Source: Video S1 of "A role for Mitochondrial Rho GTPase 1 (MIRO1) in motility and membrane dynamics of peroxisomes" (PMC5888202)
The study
The authors ask how peroxisomes in cultured mammalian cells are linked to microtubule motors, and test MIRO1, a GTPase known as a motor adaptor on mitochondria. They express versions of MIRO1 targeted only to peroxisomes, film living cells, and track peroxisomes automatically.

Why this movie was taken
It is the control for a comparison with COS-7 cells that also express a constitutively active, peroxisome-targeted MIRO1. This COS-7 cell was transfected only with EGFP-SKL, a green fluorescent marker that labels peroxisomes (green). Single panel, spinning-disk microscopy at 37°C. The methods describe continuous streams of 5-plane stacks (0.5 µm planes, 100 ms exposure per plane), 500 stacks per COS-7 cell; this file has 250 frames, played at 10× real speed. The exact interval between the frames of this file is not stated and no clock is printed. Scale bar 20 µm.

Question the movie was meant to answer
How are peroxisomes distributed in a control cell, and how does each of them move, if at all, over the recording?

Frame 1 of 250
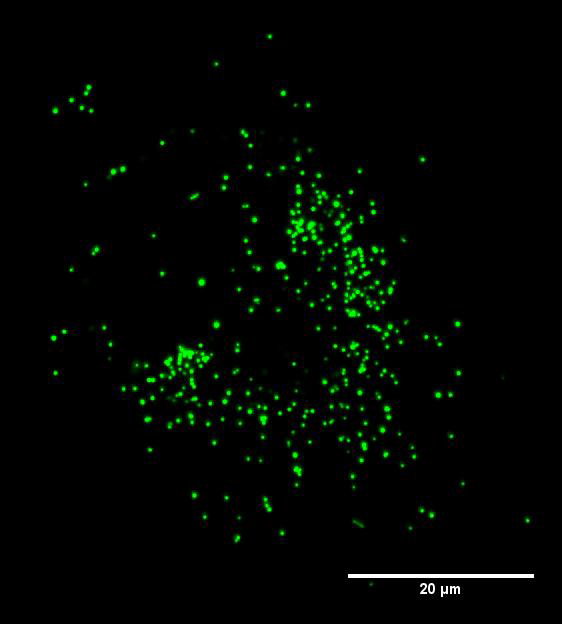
This COS-7 cell imports EGFP-SKL into its peroxisomes: the receptor PEX5 recognises the SKL tail and carries the protein across the peroxisomal membrane. With almost no cytosolic haze here, import appears efficient, so each punctum reports a peroxisome or a few too close to resolve. The cell outline, nucleus and microtubules are unlabelled.

In mammalian cells, peroxisomes oxidise very-long-chain fatty acids and handle hydrogen peroxide. From other work, most jostle locally, often tethered to the ER, while a minority make fast runs on microtubules, drawn outward by kinesin and inward by dynein. The study asks whether MIRO1 helps recruit those motors; this cell, without the added MIRO1, sets the baseline.

Several hundred peroxisomes are present, mostly separate and round, with a few short rods that could be elongating organelles or ones that moved during the stack. They are unevenly spread: crowded on two sides of a sparser central region, probably around the nucleus, and thinning to scattered single peroxisomes in the periphery. They are neither collapsed at one centre nor piled up at the cell edge, as might be expected if inward or outward transport dominated. One frame cannot show which are moving; the following frames must separate jostling from directed runs.

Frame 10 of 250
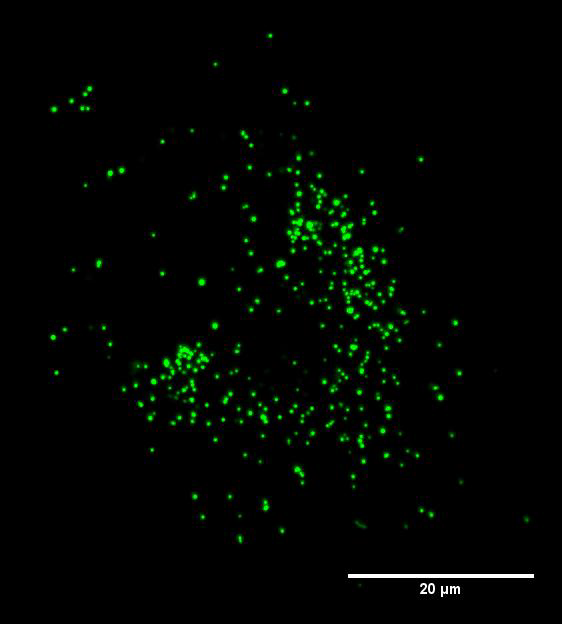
Most peroxisomes stay within a fraction of a micrometre of where they started, so the overall distribution holds, while a few travel. This is the local jostling expected of organelles that are tethered or confined in crowded cytoplasm.

The clearest exceptions are two members of a small group at the cell's sparse flank. They leave a third behind and move roughly 3 µm each toward the crowded region, covering the distance over several frames, with one pausing while the other continues. Sustained inward travel beside a nearly still neighbour argues against whole-cell drift and suggests microtubule transport, probably by dynein, although microtubule polarity is unseen and exact identities are uncertain. Each stack takes at least 0.5 s, but without the frame interval speed cannot be fixed.

Nearby, one peroxisome moves up to another and settles beside it; this shows proximity, not fusion. The lower peripheral rod persists and bends slightly, so it is better read as an elongated peroxisome than motion smear.

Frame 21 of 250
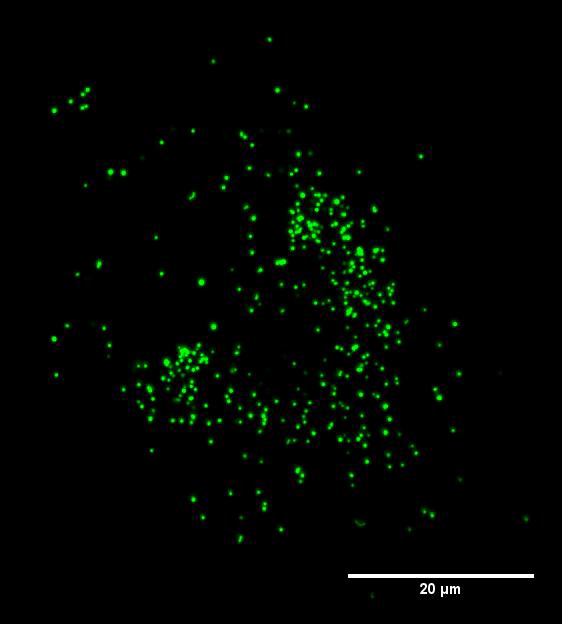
One of the two inward travellers finishes its run early in this interval. It covers nearly 2 µm more and stops by about frame 13 among peroxisomes at the crowd's outer edge, where I can no longer tell it apart. Its whole path is then about 5.5 µm in some 8 frames and nearly straight, which strengthens the case for dynein-driven transport along a microtubule. Elsewhere local jostling dominates: the perinuclear crowds and scattered peripheral peroxisomes keep their layout. Most peroxisomes shift by well under 1 µm, in different directions even among neighbours, so they are moving individually within stable cytoplasm.

One peroxisome leaves a tight cluster in the lower periphery, moving about 1.3 µm toward the cell interior early on and then slowing while its two companions stay put. Such a short, interrupted shift could be a brief dynein-driven step, but a pull from the ER or chance motion would also fit. Separation alone does not show fission, since these may have been distinct organelles that were unresolved before.

The large peroxisome bordering the sparse centre now looks two-lobed and elongated, through either a shape change or a neighbour pressed alongside. The peripheral rod curves further while barely moving, so it is flexible and probably held in place.

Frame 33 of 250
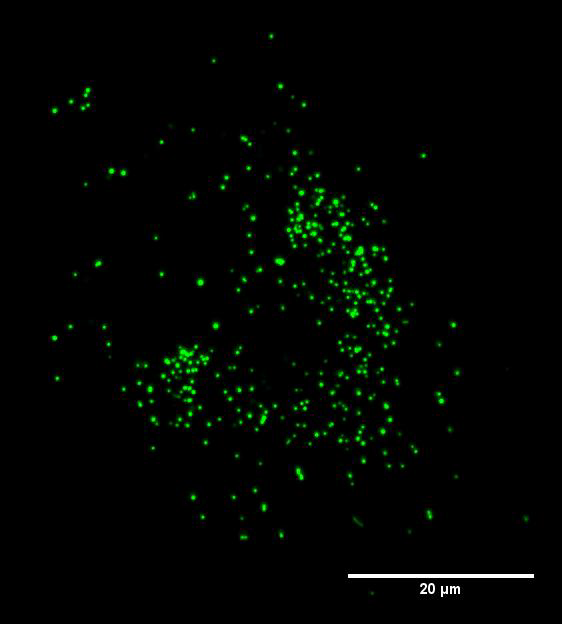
Local jostling still dominates and the distribution holds, but one peroxisome beside the sparse centre shows a slower kind of displacement. It leaves a faint neighbour that stays put and moves about 2 µm away from the central region, quickest at the start and then by small same-direction shifts. This persistence is hard to explain by random jostling alone; intermittent kinesin or dynein pulling is plausible, as is towing by attached ER or a moving microtubule. On the opposite flank, a faint peroxisome probably shifts about 1.5 µm toward the crowd. Displacements in both directions across the cell show no common flow.

The large two-lobed peroxisome becomes more compact, which weakens the case for lasting elongation and fits two apposed organelles or one changing orientation. Two peripheral neighbours also draw together, without evidence of fusion. The curved rod straightens near its original position, supporting a flexible, locally restrained peroxisome.

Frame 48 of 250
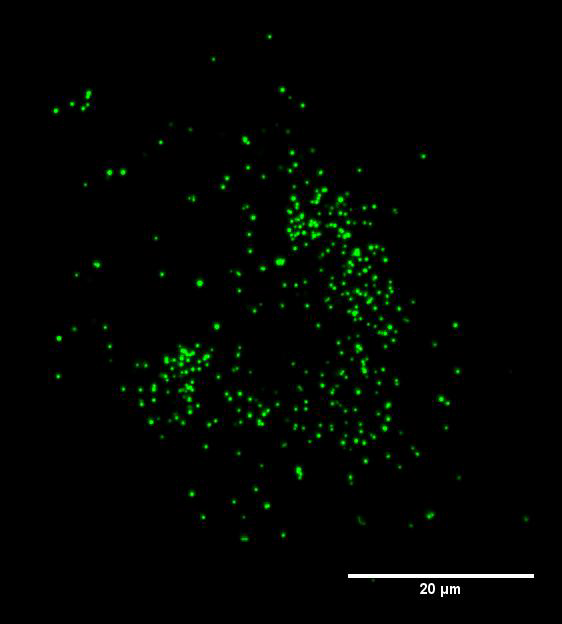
Peroxisomes remain mostly confined, and both crowds keep their places, but opposed short runs occur close together in the lower tail of the larger crowd. One peroxisome moves about 2 µm outward in roughly five frames near the start; later another moves about 2 µm the other way, toward the crowd. Abrupt runs in opposite directions through the same patch of cytoplasm argue against flow and favour brief motor pulling, probably by kinesin and dynein.

Other displacements are shorter. The faint outermost peroxisome at the lower periphery shifts about 1.5 µm inward, wavering from side to side; a faint one below the smaller crowd probably moves a similar distance toward it, while another leaves the outer edge of the larger crowd. Slow dynein pulling, towing by ER or local cytoplasmic movement could explain the inward creep. Two peroxisomes at the far flank also shift inward by about 0.5 µm, but nearby ones barely move, so retraction of the whole cell is unlikely.

Beside the sparse centre, one peroxisome stays put at first, then shifts nearly 1 µm to a faint neighbour and stops there. Such contacts look reversible: another tight group loosens, and a peripheral pair swings round without separating. The peripheral rod bends into a hook near its original site, again flexing without travelling.

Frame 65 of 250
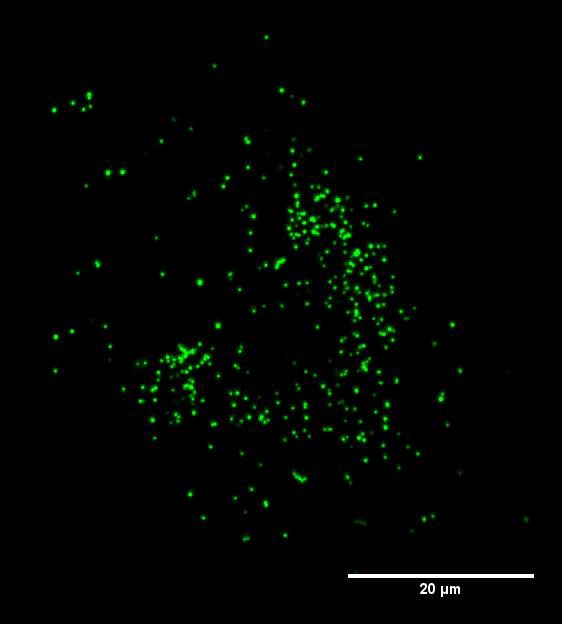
Peroxisomes stay largely confined, and I can follow no clear multi-micrometre run; the main activity is the opening and closing of small groups. The large body bordering the sparse centre, compact early on, becomes lobed and then stretches to about 1.5 µm. A tight group below the sparse centre likewise spreads into a beaded chain of similar length, mostly in the second half. Motors could be pulling one member while another stays anchored, or several apposed peroxisomes could be lining up along an unseen microtubule or ER tubule. The beading fits a group, though true elongation is not excluded; in other work, growth by elongation is generally slower than this.

A peripheral pair, barely resolved before, separates to about 1 µm. Elsewhere, two peroxisomes close up, so separation need not mean fission, nor contact fusion. The peripheral rod unbends in place. Near the upper edge one outlying peroxisome shifts about 0.7 µm inward, while the outermost one does not move in and most neighbours do not follow, which suggests individual movement rather than cell retraction. The faint outermost peroxisome at the lower edge keeps wavering and creeping inward.

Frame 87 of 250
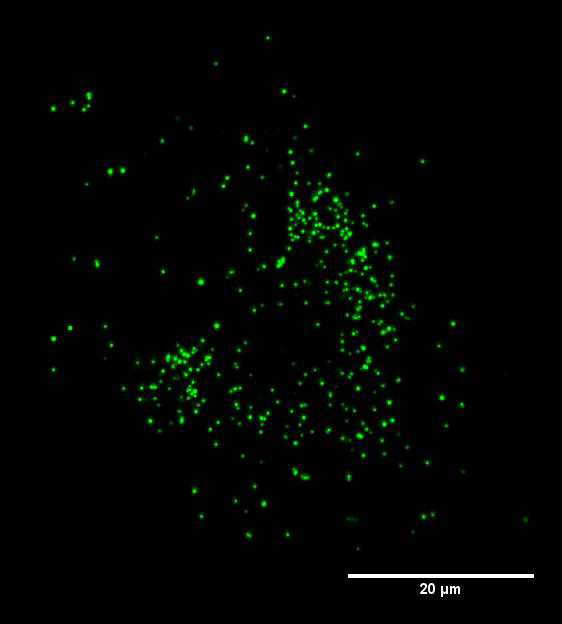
Directed transport now shows on both sides of the cell against mostly confined peroxisomes. A peroxisome near the upper edge, still until then, runs about 4.5 µm inward over only about five frames, so fast that it smears within single stacks. It stops, then drifts back about 1.8 µm over the next dozen frames, ending roughly 2.7 µm from where it started. At no less than 0.5 s per stack its average speed is at most about 1.8 µm/s. At the opposite flank, one of two touching peroxisomes swings round its partner, leaves it midway and settles about 2 µm farther outward. Distance and abruptness favour microtubule transport, probably dynein inward and kinesin outward, though microtubule polarity is unseen. The slow drift back could be weak opposing pull or recoil of an attached membrane. With both crowds unmoved, such rare, opposed runs would leave the overall distribution nearly unchanged.

The beaded chain below the sparse centre opens into two groups, and the large lobed body shortens and turns. Both changes favour loosely apposed peroxisomes over growing ones, although fission of the chain is not excluded. A faint peripheral rod shifts sideways by just under 1 µm while staying elongated, so its local restraint is not rigid.

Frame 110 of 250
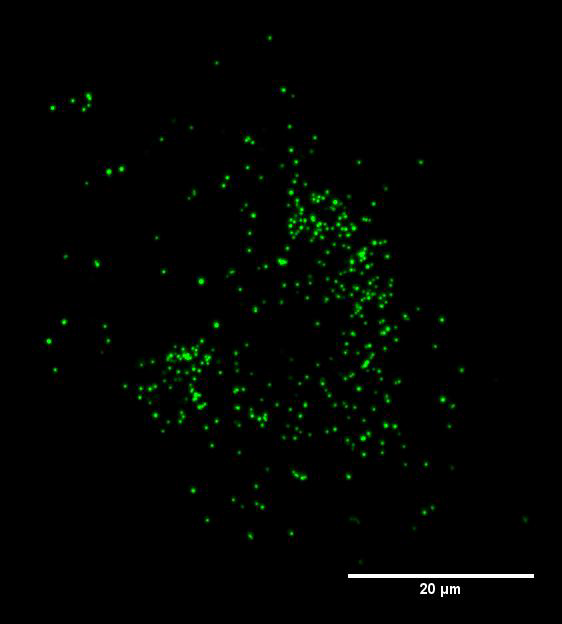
Confinement still dominates and both crowds hold, while single peroxisomes make brief moves in opposing directions. One at the right flank stays put until near the end, then jumps about 1.3 µm inward as its neighbours shift little. That abruptness after a long rest suggests a short motor-driven burst, probably dynein, though a released tether or ER pull is possible. Lower on the same flank, the peroxisome that left its bright partner wavers back toward it, regaining about 1 µm. The faint outermost peroxisome at the lower edge shifts about 1 µm outward, also late, giving back only a small part of its roughly 4 µm inward creep. At the left flank, three move outward by under 1 µm. Such reversals would cause little net redistribution.

The two groups from the beaded chain rejoin as a continuous arc, which weakens the case for fission and favours loosely apposed peroxisomes. A bright peripheral punctum likewise resolves into two dimmer ones, most simply two overlapping organelles separating. The large lobed body turns and compacts, while peroxisomes beside the sparse centre line up in a short row, perhaps along an unseen microtubule or ER tubule.

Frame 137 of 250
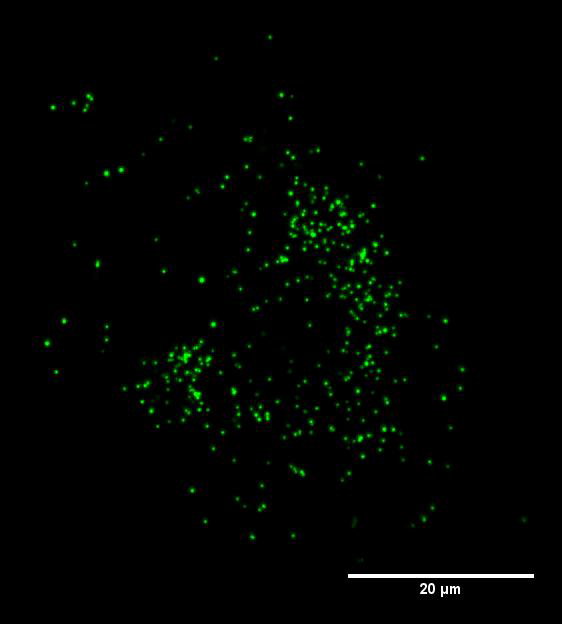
Confinement still dominates, but two outlying peroxisomes make excursions. The faint outermost one at the lower edge sweeps about 3 µm sideways and slightly inward in roughly five frames, then wanders back to near where it began by the end of the interval. The quick leg fits a short motor run; the return could be an opposing motor or recoil of a tether, and either way net relocation is close to zero.

At the right flank one peroxisome makes a stepwise excursion. It waits beside its brighter partner, swings round it midway through the interval, then leaves late, ending about 2 µm from its starting place while the partner and nearby peroxisomes barely move. The pauses and abrupt shifts suggest intermittent motor pulling, though release from a tether or ER towing would also fit. Because its net path runs roughly along the flank, inward or outward direction gives no clue to the motor. At the left flank, one peroxisome probably moves about 1.6 µm obliquely inward.

The large lobed body now opens into a row of separate puncta, strengthening the case for closely apposed peroxisomes. Another bright punctum resolves into two, while a pair below the sparse centre closes up, so grouping remains reversible. The faint peripheral rod turns from roughly crosswise to upright early, then holds near its original site, pivoting without travelling.

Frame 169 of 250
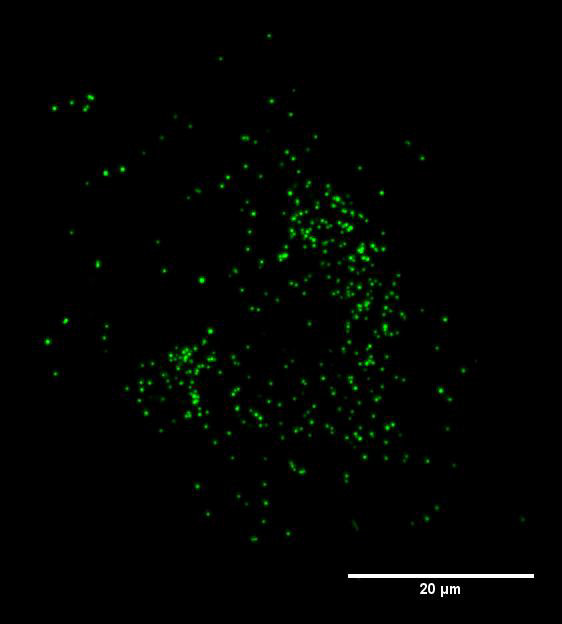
One peroxisome makes a long outward run from beyond the larger crowd's outer edge, against otherwise confined organelles. It waits there at first, then travels nearly 5 µm away from the crowd over roughly 20 frames, pausing once for a few frames and then resuming before it slows at the end. Persistence in one direction through a pause favours intermittent kinesin on microtubules; the modest speed, at most about 0.5 µm/s averaged with the pause, would also allow towing by a growing ER tubule. Nearby, another steps outward by about 1.7 µm.

At the right flank, the one that had left its brighter partner comes back toward it by about 1.6 µm in the first half and then stays near it. Reversal suggests alternating motor pulls or an elastic tether drawing it back, so the previous excursion brought little lasting relocation. In the lower periphery, one leaves its companion midway and settles about 1.4 µm outward, while two neighbours creep inward by under 1 µm. Both crowds hold.

Below the sparse centre, loosely grouped peroxisomes draw into an oblique row midway and keep it, perhaps aligned by an unseen microtubule or ER tubule. The faint rod tilts in place.

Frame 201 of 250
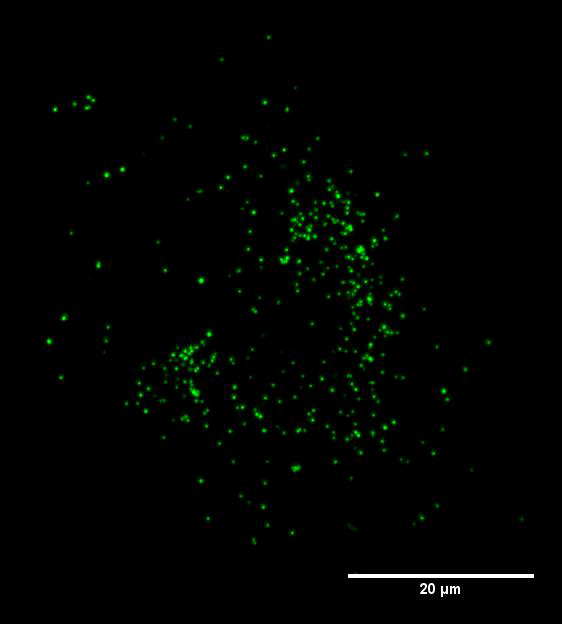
One peroxisome at the right flank makes a long outward run against otherwise confined peroxisomes. It rests until about frame 171, travels about 5.5 µm in a nearly straight line over roughly 8 frames, then stops and holds its new position, matching the longest inward run near the start of the recording. It speeds up partway, while the neighbouring bright pair barely moves. Distance, straightness and the abrupt stop strongly favour motor transport along a microtubule, probably by kinesin. At no less than 0.5 s per stack, its average speed would be about 1.4 µm/s or lower, compatible with kinesin.

It is not alone: late in the interval another leaves the larger crowd's outer edge and moves nearly 3 µm outward within about five frames, and one in the lower right periphery steps about 2 µm outward. Against these, the upper right peroxisome that had just run outward falls back by about 1.7 µm. So this control cell can move peroxisomes far in both directions without added MIRO1, but few do so, and both crowds hold.

Elsewhere, grouping still changes reversibly: two spread-out peroxisomes in the lower periphery pack together, as does a pair beside the sparse centre. The oblique row below that centre shortens, so its alignment was not lasting.

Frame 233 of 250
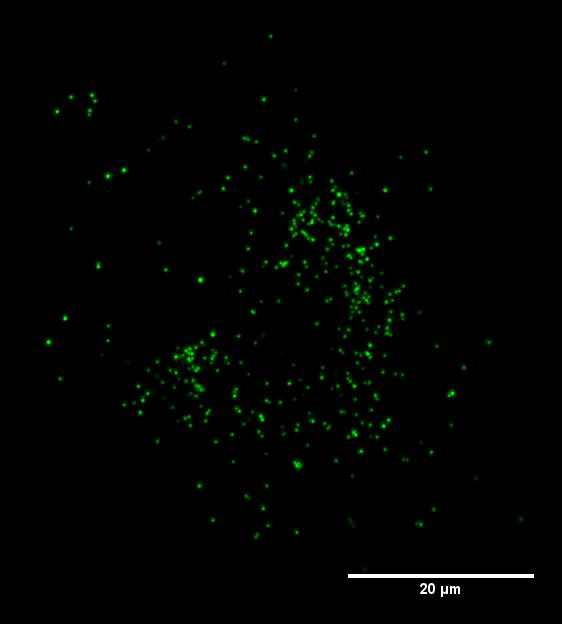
Most peroxisomes remain confined, but the one that had just left the larger crowd's outer edge continues outward in two legs. After a pause it moves about 2.5 µm along the crowd's flank, halts for a couple of frames, then turns by roughly a right angle and goes a further 3 µm outward by about frame 213, where it stays. Its net path here is about 4.5 µm. Distance and arrest favour kinesin transport, and the sharp turn at a pause would fit a switch from one microtubule to a crossing one, though no track is visible.

From the smaller crowd, another peroxisome leaves near the middle of the interval and moves about 3.5 µm toward the sparse centre, perhaps passing over or under the nucleus. In the far upper left group, one dashes about 2 µm outward and partly returns. Near the upper edge, another probably moves about 1.5 µm inward, so transport still runs both ways and both crowds hold. At the right flank, the bright pair behaves differently: it creeps just under 1 µm outward while closing up. This gradual joint drift fits a shared tether or moving ER better than a motor burst.

Grouping stays reversible. Within the larger crowd, several peroxisomes line up in short strings, perhaps along unseen microtubules or ER tubules, while the large lobed body turns. The faint peripheral rod pivots upright again near its original site.

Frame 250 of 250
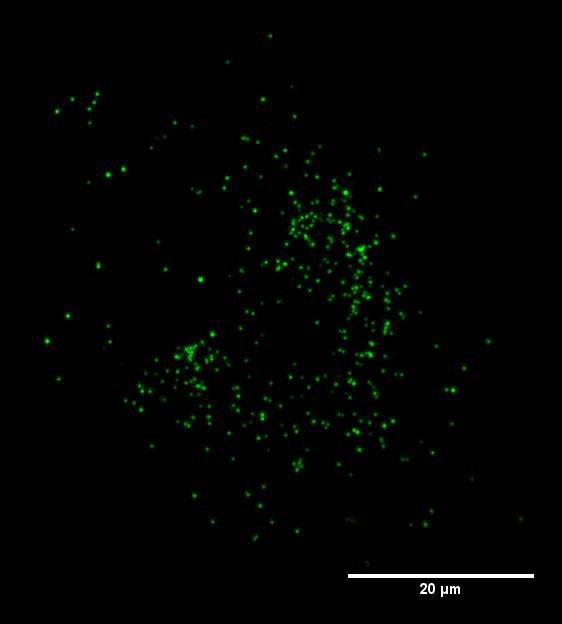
The recording ends with the peroxisomes still mostly confined and both crowds in place. Near the upper right edge two peroxisomes move inward by about 1.8 and 2.3 µm midway through the interval; they appear to be the same two that had made long outward runs from the crowd, now giving back part of the distance. Reversal by the same organelle fits alternating kinesin and dynein pulls, with dynein the likely driver here. In the lower periphery another creeps about 1.2 µm outward in small steps, which could be intermittent kinesin or towing by ER.

Contacts continue to loosen. One tight lower peripheral pair separates to about 1.6 µm, its members going opposite ways, and the bright right-flank pair reopens. A compact group below the sparse centre opens into several puncta in the second half, and the large lobed body again resolves into several, supporting apposed peroxisomes. The peripheral rod swings late to crosswise, still near its original site.

Overall, this control cell keeps a stable, broad distribution through local restraint plus rare, interrupted, opposed transport. Motors probably already reach some peroxisomes without added MIRO1; whether endogenous MIRO1 contributes cannot be judged here.

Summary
Peroxisomes in this COS-7 cell import EGFP-SKL efficiently and hold a broad distribution by combining local restraint with rare transport. Frame numbers serve as times because the interval is not stated. From frame 1 to 250, two crowds flank a sparse central region, probably around the nucleus, and single peroxisomes occupy the periphery. Most peroxisomes jostle individually, as expected if ER tethers or crowded cytoplasm confine them.

A few travel. Inward, one goes about 5.5 µm to the crowd's edge (frames 5–13) and one 4.5 µm from the upper edge (68–73). Outward, one goes nearly 5 µm (145–164), one 5.5 µm (171–179), and one leaves the larger crowd in several legs with pauses and a sharp turn (197–213). Several later give back part of the distance: the upper-edge one by frame 87, and two of the outward runners at 237–244. Dynein and kinesin on microtubules are the likely drivers, though neither is labelled. Because the runs are rare, interrupted and opposed, they leave the crowds in place. The signal falls by about half, which most simply reflects bleaching.

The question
The movie answers the distribution part clearly: frames 1, 33, 87, 169 and 250 show peroxisomes spread broadly but unevenly, neither gathered at one centre nor piled at the cell edge, and their overall spread does not change.

It answers the movement part largely. Over each interval between notes, the typical peroxisome ends 0.2–0.35 µm from where it began, and only about 1–6% end more than 1 µm away; runs of 4–5 µm number only a handful. These fractions are approximate, because identities can swap within the crowds and very fast runs break the tracking. They agree with the view that 85–95% of peroxisome movement is short-range [PMC6284566]. Without a frame interval exact speeds cannot be given, but at no less than 0.5 s per stack the fastest runs average at most 1–2 µm/s. One control cell also cannot show whether endogenous MIRO1 contributes: other work found directed motility unchanged in cells lacking MIRO1, yet reduced in another cell type after silencing it [PMC6284566].

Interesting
1. Peroxisomes form reversible groups. The chain below the sparse centre splits by frame 87 and rejoins by 110; the large lobed body resolves into puncta by 137 and again by 250. This could reflect peroxisome–peroxisome contacts or a shared ER or microtubule track. I am fairly sure of the regrouping, unsure of the cause. Super-resolution imaging with ER and microtubule labels, or photoactivating one member, would test it.

2. Peroxisomes that run out tend to come partly back (frames 73–87, 149–155, 175–181 and 237–244). Alternating motors or an elastic ER attachment could do this. I am confident of the returns, not of the cause. Labelling the ER would show whether a stretched tubule follows the runner, and depleting ACBD5, which raises mean peroxisome speed in fibroblasts from 70 to 100 nm/s [PMC5294785], should lengthen net travel if the attachment matters.

3. The faint peripheral rod bends, pivots and turns yet remains near its original site throughout, and one large, bright, solitary peroxisome in the sparse left flank never strays more than about 0.5 µm despite open surroundings. A flexible local tether, perhaps ACBD5–VAPB contact with the ER, is possible; size or lack of motors could also hold the large one. Two examples are weak evidence. Depleting ACBD5 or VAPB should free them if tethering is correct, and correlating size with mobility, with and without nocodazole, would help.

